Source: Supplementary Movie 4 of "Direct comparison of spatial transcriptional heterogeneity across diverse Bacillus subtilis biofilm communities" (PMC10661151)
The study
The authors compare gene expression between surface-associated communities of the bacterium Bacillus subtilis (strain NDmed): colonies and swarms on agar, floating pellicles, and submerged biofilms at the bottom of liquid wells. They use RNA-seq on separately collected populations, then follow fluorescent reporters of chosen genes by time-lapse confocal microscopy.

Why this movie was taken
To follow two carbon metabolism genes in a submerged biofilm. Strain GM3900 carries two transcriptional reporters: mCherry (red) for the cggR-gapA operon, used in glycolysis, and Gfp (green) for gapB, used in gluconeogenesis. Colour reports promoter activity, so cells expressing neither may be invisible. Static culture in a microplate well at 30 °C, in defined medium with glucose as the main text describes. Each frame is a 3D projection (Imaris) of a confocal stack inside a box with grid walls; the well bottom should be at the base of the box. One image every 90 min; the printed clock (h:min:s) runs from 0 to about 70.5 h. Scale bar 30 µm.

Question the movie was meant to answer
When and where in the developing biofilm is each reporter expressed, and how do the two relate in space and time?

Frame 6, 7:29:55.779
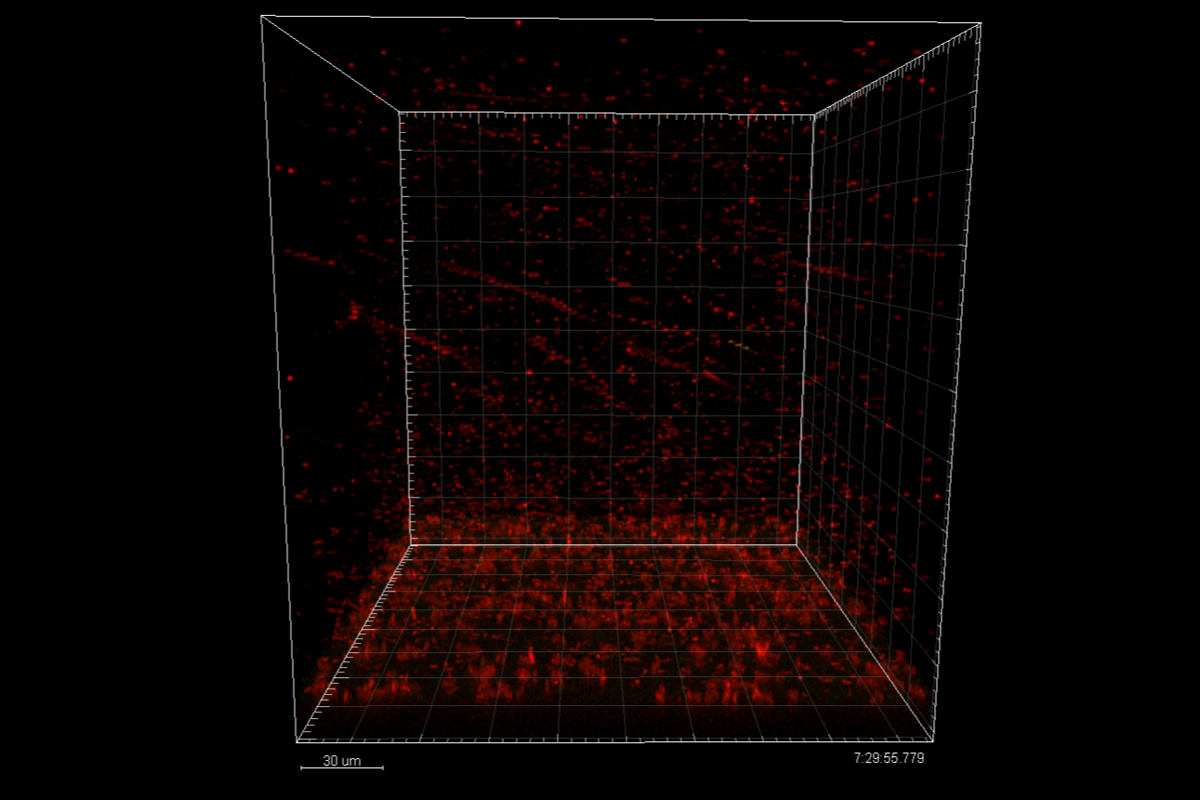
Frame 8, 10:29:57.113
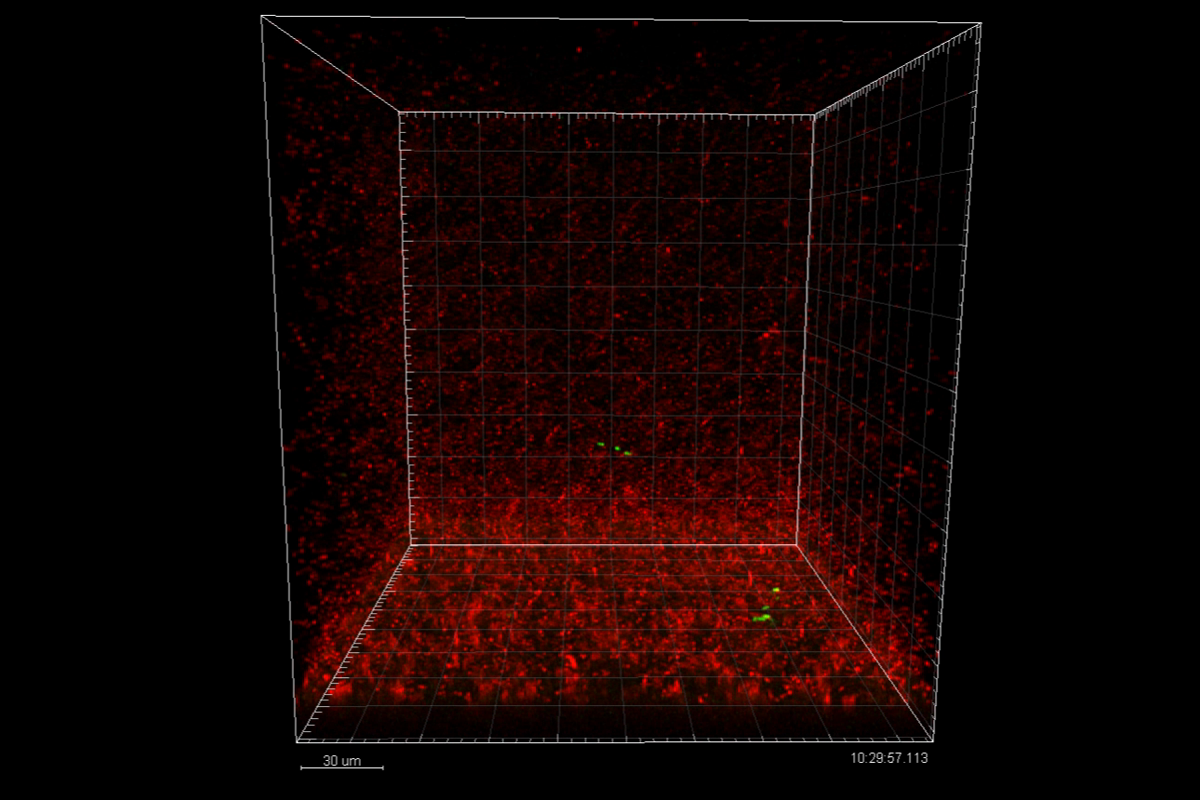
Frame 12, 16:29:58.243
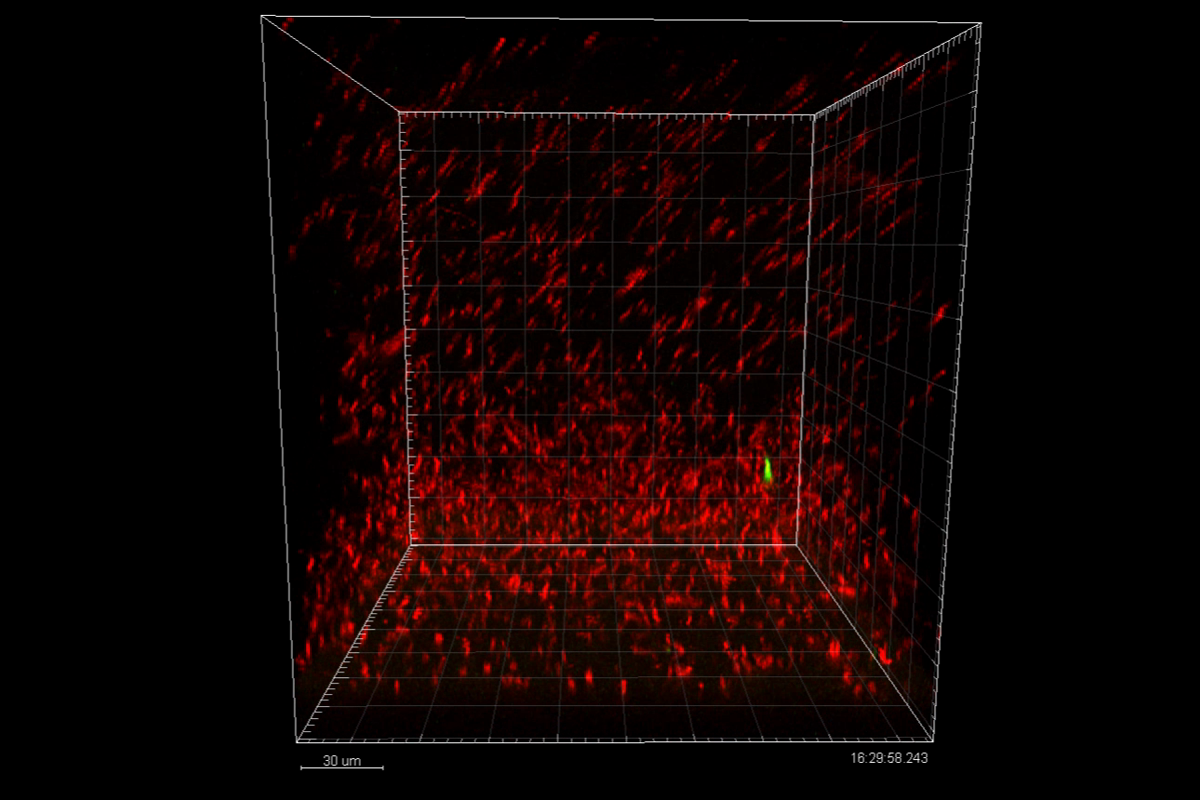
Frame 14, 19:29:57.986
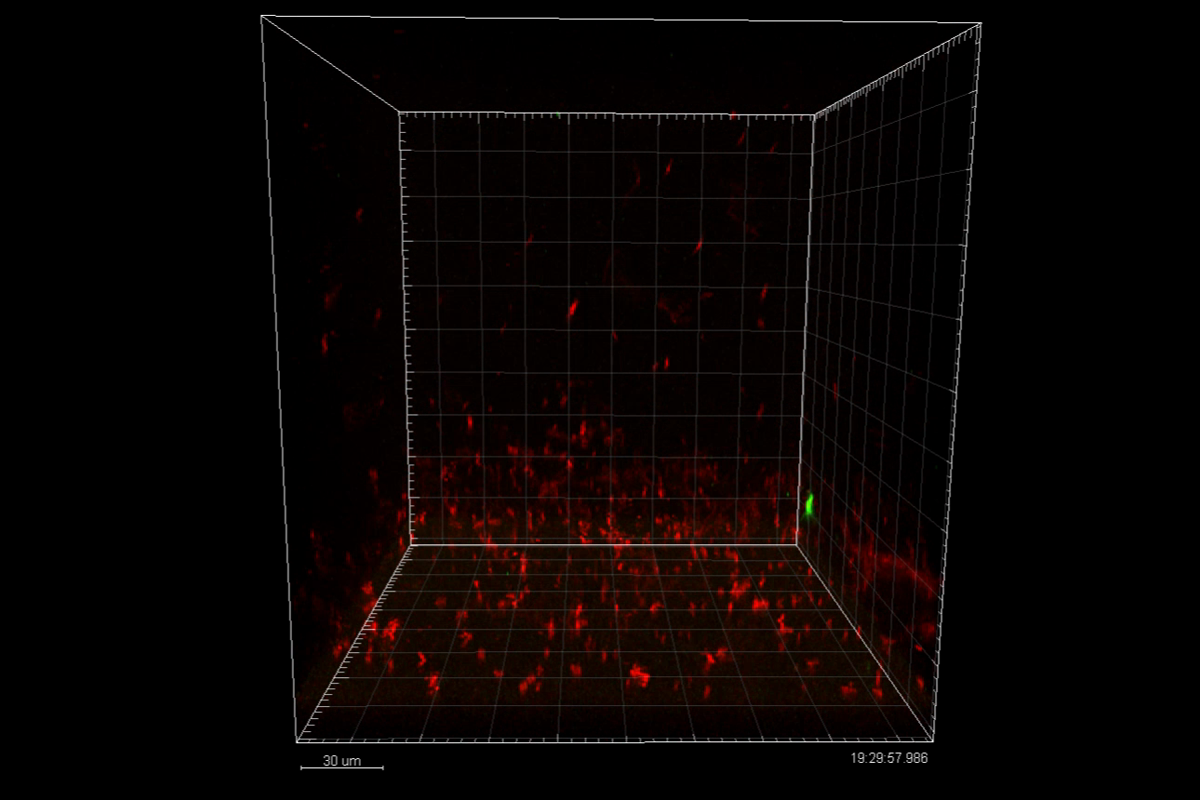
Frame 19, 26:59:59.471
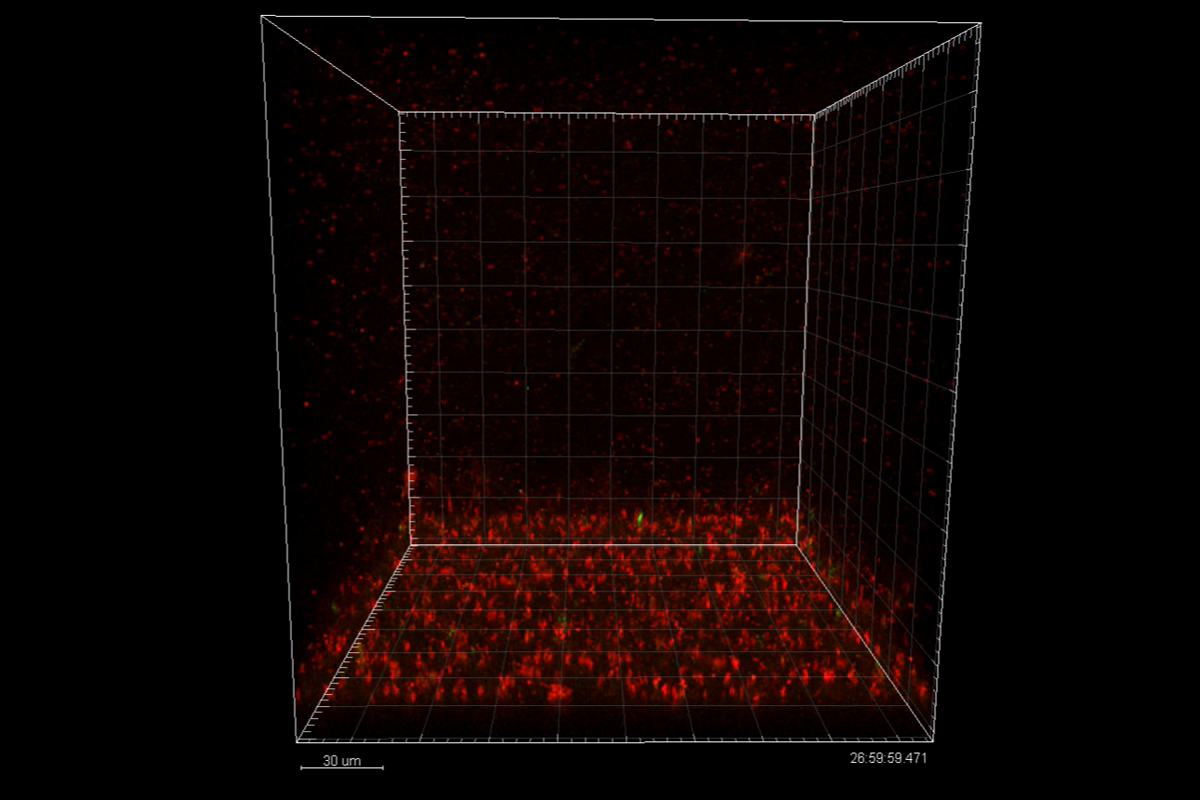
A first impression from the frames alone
The glycolysis-reporting carpet is lost and rebuilt without a general gapB response. Seen: attached mCherry-positive cells thin from about 15 h, are sparsest near 21 h, and form a dense carpet again by 27 h, while Gfp stays confined to rare objects. Inference: if glucose had run out, CcpN repression of gapB should have been relieved broadly, so the dip probably has another cause. Options are replacement of the first community by a second, released nutrients from lysed cells feeding regrowth, or residents that went dark and relit. The distinction decides whether the mature biofilm descends from the first carpet.

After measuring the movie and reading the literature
Biofilm's sugar-burning signal dips, then returns
Bright cells reporting sugar breakdown become scarce at the base of a bacterial biofilm at about 21 hours and are common again by 27 hours while the opposite pathway stays largely off, a dip the authors already plot in three replicates and attribute to sugar running out and dead cells feeding survivors.

What cannot be tested comes first. This well had no constitutive marker, dead-cell stain or glucose reading, and images are 90 min apart, so the cause of the dip and the descent of the later layer are untested here.

The dip itself is real. At the base, area bright in the glycolysis reporter shrank from 40.6% at 10.5 h to 4.8% at 21 h and returned to 24.8% at 27 h; distinct objects went from 315 to 75 to 218. Green objects numbered one to three in 10 of 10 frames from 13.5 to 27 h, although the same measurement catches the general gapB rise after 42 h. The dip appears in 3 of 3 published replicates.

Was the carpet lost and rebuilt? In 2 of 2 movies that label cells without these promoters, no matching loss of attached cells is seen, and the constitutive band is continuous in 3 of 3 replicates. These are other wells, so continuity here is inference, helped by faint chains still visible during the dip.

Did bright cells leave or dim? Uniform dimming is excluded: it predicts nothing above 100 at 21 h, and 0.63% was seen. Over 15 tiles at 21 h, removal fitted better in 10, dimming in 0, with 5 ties. But at 19.5 h the split was 8 to 5-6, and artificial uneven dimming was called removal in 7 of 15 control tiles. So loss and uneven dimming remain mixed possibilities. Dead-cell stain in the column peaks at 15-18 h in Movie 5, which suits some lysis; departure is not excluded.

The first reader argued that exhausted glucose should switch gapB on broadly. That argument is neither proved nor refuted. The medium contains citrate and glutamate, so lack of other substrate is a weak excuse; falling ackA after 13 h is only indirect evidence of glucose limitation.

The paper already reports all the main parts: decline on glucose consumption, derepression in small clusters, glycolysis regained after 24 h, and dead cells as possible food, with Fig. 2c-d and Supplementary Figs 8, 12 and 13. Two loose ends remain: recovery starts at 22.5 h, before the plotted death maximum near 24-25 h, and the skfA reporter rises mainly after about 20 h, after death begins. Clocks of separate wells may differ.

Low score: real, replicated and explained in outline by the authors. A constitutive marker in GM3900 at short intervals would settle loss against dimming.

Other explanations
Whole first community replaced by a second (0.08): for, low position memory; against, attached biomass unbroken in 2 of 2 label movies and 3 of 3 GFP replicates, all in other wells.
Residents that all went dark and relit, unevenly (0.2): for, unbroken biomass, faint chains, and uneven dimming reproduces a mixed tile score (7 of 15 removal) much like 19.5 h (8 of 15); against, at 21 h no tile favours dimming (0 of 15) and a stable mCherry should fade slowly without growth (established knowledge). Uniform dimming is excluded.
Departure without death (0.09): for, hag oscillates and a pellicle forms, column objects change form; against, PI rises then in another well. The movie cannot tell departure from lysis.
Display, focus or laser change (0.03): against, brightest survivors keep brightness, recovery is gradual, 3 of 3 replicates dip, and Methods report reflected-laser intensity within 10%.
Glucose not exhausted, as the first reader argued: not refuted. Low gapB and citrate and glutamate in the medium keep it open; falling ackA is indirect evidence against. It concerns the trigger, so it overlaps the mechanisms above.

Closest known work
PMC10661151 (source, opened): nearest. Same movie, same dip and regain, 3 of 3 replicates, same feeding hypothesis. Left as new: only the finding that the fall is not uniform dimming, and that recovery begins before the plotted death maximum; neither changes the account. PMC6025961 (passages opened): clonal liquid B. subtilis splits into acetate- and acetoin-producing subpopulations, acetate later reabsorbed; shares metabolic exchange, differs in having no biofilm dip of gapA/gapB in the passages read. PMC6529636 (abstract only): bulk metabolic remodelling in pellicles. PMC9005697 (abstract only): viability through the water column in pellicle growth. The source's reference 36 on chain formation and anaerobic reorganisation is known here only through the source text.

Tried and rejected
Floor-pattern correlation to follow residents: uninformative. Tile test of removal against dimming: it excludes uniform dimming but its uneven-dimming control failed (7 of 15 called removal), so my first version's statement that most bright cells had gone is withdrawn. Front strip at 21 h: 0.05% seen above 100 against 0.17% for removal and 0.00 for dimming, too few pixels. Starvation without gluconeogenic substrate as the reason for low gapB: weakened by citrate and glutamate in the medium. Focus or display change: rejected. Movies 8 and 9 as biomass controls: reporters too dim or too late. Movie 6 hag: floor area 28.6% at 6 h, 16-18% at 10-18 h, about 20-29% afterwards; a dip at similar times, but hag is regulated, so it cannot count for or against biomass loss. Movie 5 GFP saturates late; only continuity used.

